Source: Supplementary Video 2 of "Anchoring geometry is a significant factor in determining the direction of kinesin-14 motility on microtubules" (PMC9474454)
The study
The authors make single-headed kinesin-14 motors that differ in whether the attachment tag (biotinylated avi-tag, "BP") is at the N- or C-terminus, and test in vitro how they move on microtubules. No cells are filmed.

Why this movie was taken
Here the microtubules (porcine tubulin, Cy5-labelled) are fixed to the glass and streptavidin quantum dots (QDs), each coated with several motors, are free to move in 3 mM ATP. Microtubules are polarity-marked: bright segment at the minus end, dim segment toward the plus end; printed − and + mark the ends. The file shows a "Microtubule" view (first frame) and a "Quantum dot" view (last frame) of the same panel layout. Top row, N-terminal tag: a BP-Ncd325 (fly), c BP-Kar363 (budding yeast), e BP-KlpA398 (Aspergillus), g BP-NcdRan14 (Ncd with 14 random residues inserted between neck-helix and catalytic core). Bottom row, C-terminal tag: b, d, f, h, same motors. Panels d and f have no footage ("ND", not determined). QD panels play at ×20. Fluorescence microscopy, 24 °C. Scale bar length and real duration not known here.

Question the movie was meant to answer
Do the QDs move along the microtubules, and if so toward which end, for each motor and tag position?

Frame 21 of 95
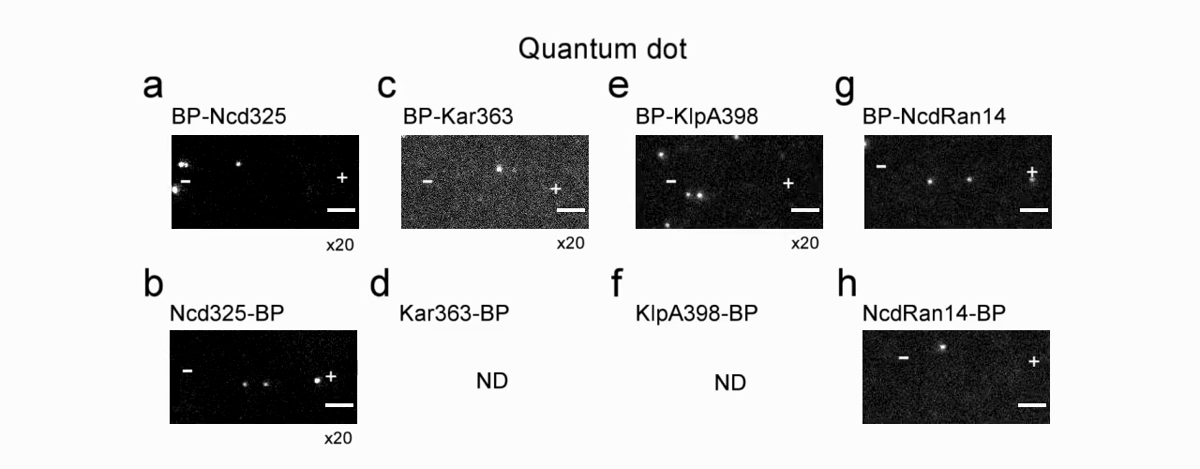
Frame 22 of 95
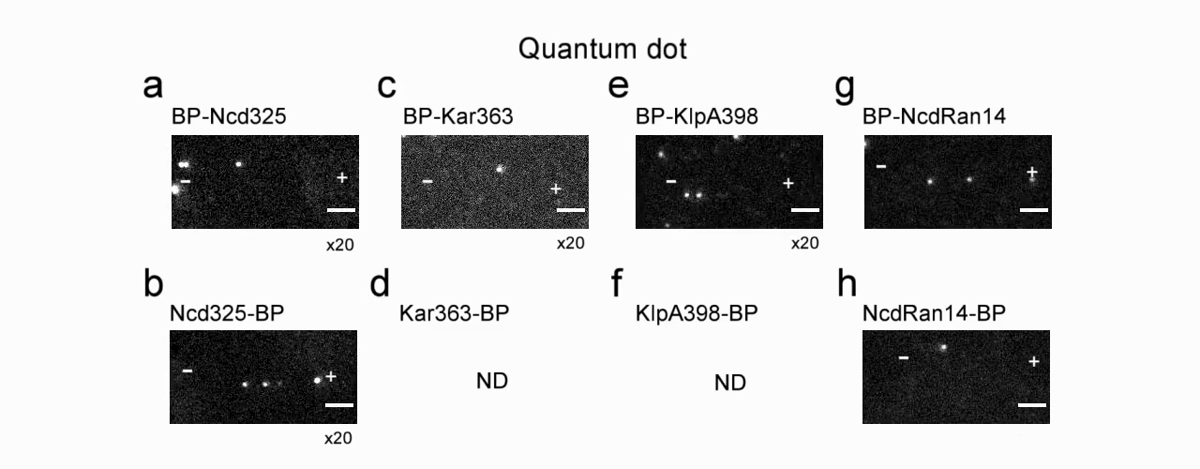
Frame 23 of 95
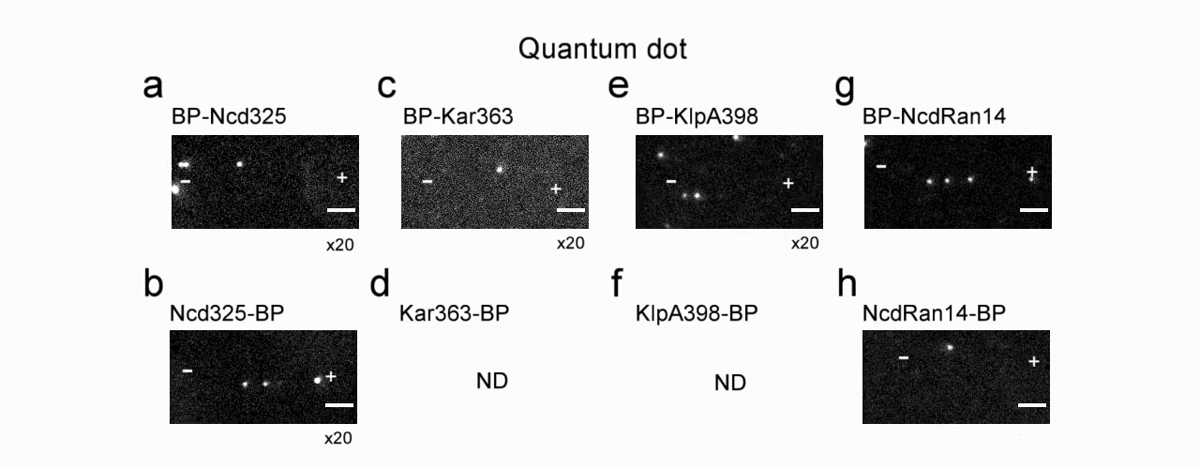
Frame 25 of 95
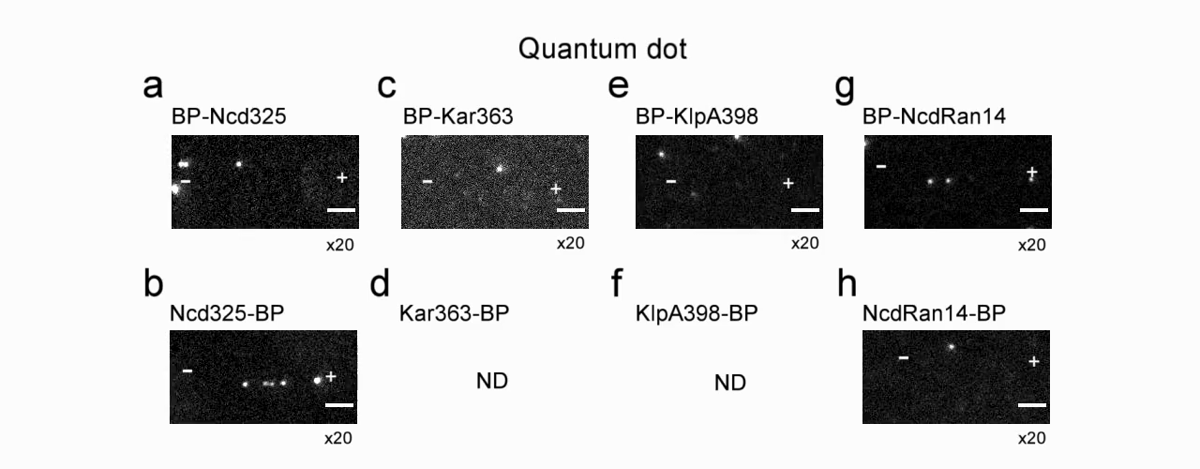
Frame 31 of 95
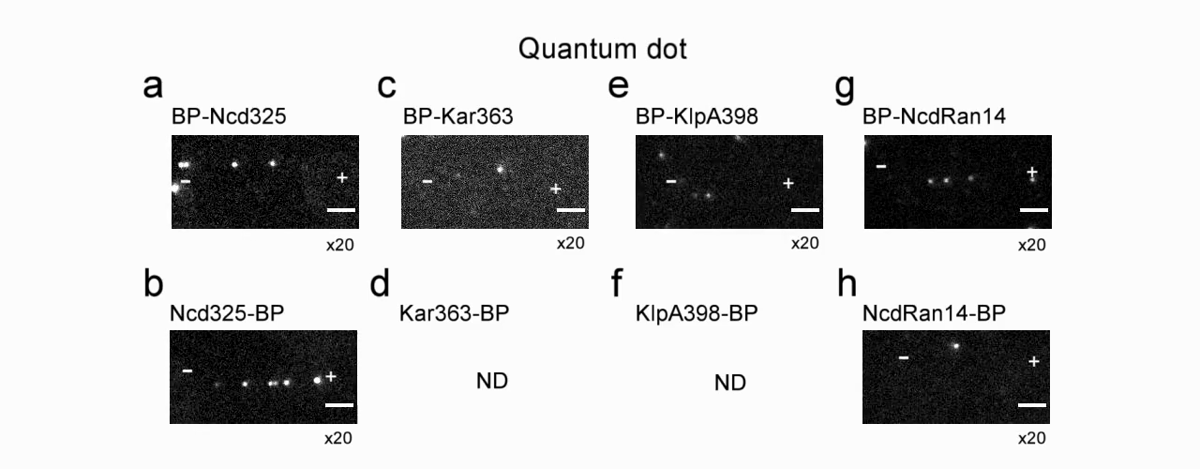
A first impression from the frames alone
Core-pulled Ncd moves its dots about twice as fast as neck-pulled Ncd, with or without the random insert. Seen by eye: the NcdRan14-BP leader covers about two scale bars in frames 25-95. An Ncd325-BP dot covers about one bar in roughly 30 frames once it starts (about 54-83). The steady BP-Ncd325 dot covers only about 1.2 bars in 70 frames. The two core-pulled constructs therefore share a similar pace, about double the neck-pulled pace. Inference: the insert barely affects the core-driven stroke. Neck-driven minus-end motion may be the net result of a neck swing working against an intrinsic plus-ward core displacement, which would make it slower. This is a quantitative asymmetry beyond a change of sign. It assumes equal bar length and frame interval across panels (all are marked x20).

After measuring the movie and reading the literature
Motor's attachment end sets speed, already published
In this paper's films, quantum dots carried by fly Ncd anchored at its C-terminus tend to run faster than dots carried by the same head anchored at its neck, but only some dots in this clip show it clearly, and the paper already measured it on hundreds of dots.

What could not be tested comes first. No movie gives ATPase rate, stroke size or motors per dot, so the cause of the speed difference is untested here.

What is seen: the dots the first reader picked do behave as described. The steady neck-anchored Ncd dot moves 37.5 nm per frame toward the minus end; a C-anchored dot moves 62-65 toward the plus end, and the C-anchored insert mutant 62. One frame is about 1.05 s in the two wild-type panels, from matching to Fig. 3. The choice of dots matters, however. Of 7 C-linked Ncd segments that travelled more than 0.25 um, 4 beat the fastest of 3 clear neck-linked tracks and 3 did not, through pausing or merging. Other C-linked dots stalled or were stuck. The ratio is about 1.7, and could be 1.4-1.5 if the Fig. 3c bar is right. The difference is within Ncd only: neck-linked KlpA dots ran at 105 and 111 nm per frame, faster than any C-linked Ncd dot.

The result is published. Table 2 gives 37, 64 and 69 nm/s from 171, 248 and 62 dots, plotted in Fig. 3d and Supplementary Fig. 5. These are running speeds, because analysis stopped at pauses. The authors state that C-linked motors are 1.5-150 times faster and credit the neck-mimic with amplifying a plus-ward core bias.

The factor of two is not fixed. Gliding differs tenfold in Table 1 and Supplementary Fig. 4, and Movie 1 gives 3 against 54 nm/s. Motor number, drag or load may contribute; this is inference, and motor loading on dots was set by a screen for stable motion.

The first reader's idea, a neck swing opposing a core displacement, resembles the paper's remark about overriding a plus-end bias. As the main cause it fits poorly: with the neck uncoupled but the N-terminal anchor kept, speed is only 10 nm/s on dots and 0.4 in gliding, too little to explain the deficit by subtraction. The flexible insert may hide some displacement, so a contribution stays open. A poor single-head lever is simpler and fits the reported lever-length scaling.

The one unremarked difference, 65 against 50 nm/s gliding with and without the insert, is weak evidence. Ncd without the insert also reaches 65 nm/s on a different C-terminal attachment, so attachment conditions alone could produce it.

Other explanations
1. Neck swing minus core displacement (first reader). For: the paper says minus-end motion overrides an inherent plus-end bias. Against: with the neck uncoupled but the N-anchor kept, plus-ward speed is 10 (QD) or 0.4 nm/s (gliding), so simple subtraction covers about 10 of a 27 nm/s QD deficit and 0.4 of a 45 nm/s gliding deficit. Caveat: the flexible insert may absorb displacement. As main cause 0.15; as a contributor, open.
2. Motor number, active fraction, drag or load. For: the same proteins differ 1.7-fold on QDs and tenfold in gliding; kinesin loading was chosen by a screen for stable motion, and motors per dot were not reported in the Methods read. Against: the authors argue from NcdRan14 that it is not the sole cause, without a count. 0.22.
3. Scale or timing differences between panels. Timing agrees in a and b; h is unchecked; the Fig. 3c bar mismatch shrinks the effect. The published speeds do not depend on this clip. 0.03.

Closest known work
Nearest: PMC9474454 (source, opened), same constructs, same measurement, largely the same interpretation; nothing of the main finding is left as new. Only the unremarked 50 vs 65 nm/s gliding difference between the two C-linked Ncd proteins remains.
PMC2922096 (opened, passages): commentary; C-terminally connected Ncd heads go plus-ward and sliding speed scales with lever length. No matched N/C single-head speeds in the passages read.
PMC3499263 (opened, passages): model of Ncd direction from neck-helix position; no two-anchor speeds in the passages read.
PMC5216134 and PMC5992172 (not opened, abstract openings only): context-dependent KlpA direction; tail slippage slowing Ncd from 270 to 60 nm/s.

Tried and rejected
Drift as the cause: isolated stuck dots in a and b move 1.7 nm/frame or less. Unequal frame interval: rejected for a and b only. Unequal printed bar: rejected; the 49 px value in frame 1 was the bright microtubule. Every C-linked dot faster than every N-linked one: rejected, 4 of 7 segments. C-anchoring faster across motors: rejected, BP-KlpA398 is faster than C-linked Ncd. Insert effect as a finding: weakened by Ncd325-Gel. Movie 1 panel g correlation was poor (minimum r 0.55) and not used; Movie 3 speed not used. First call failed on a missing module.

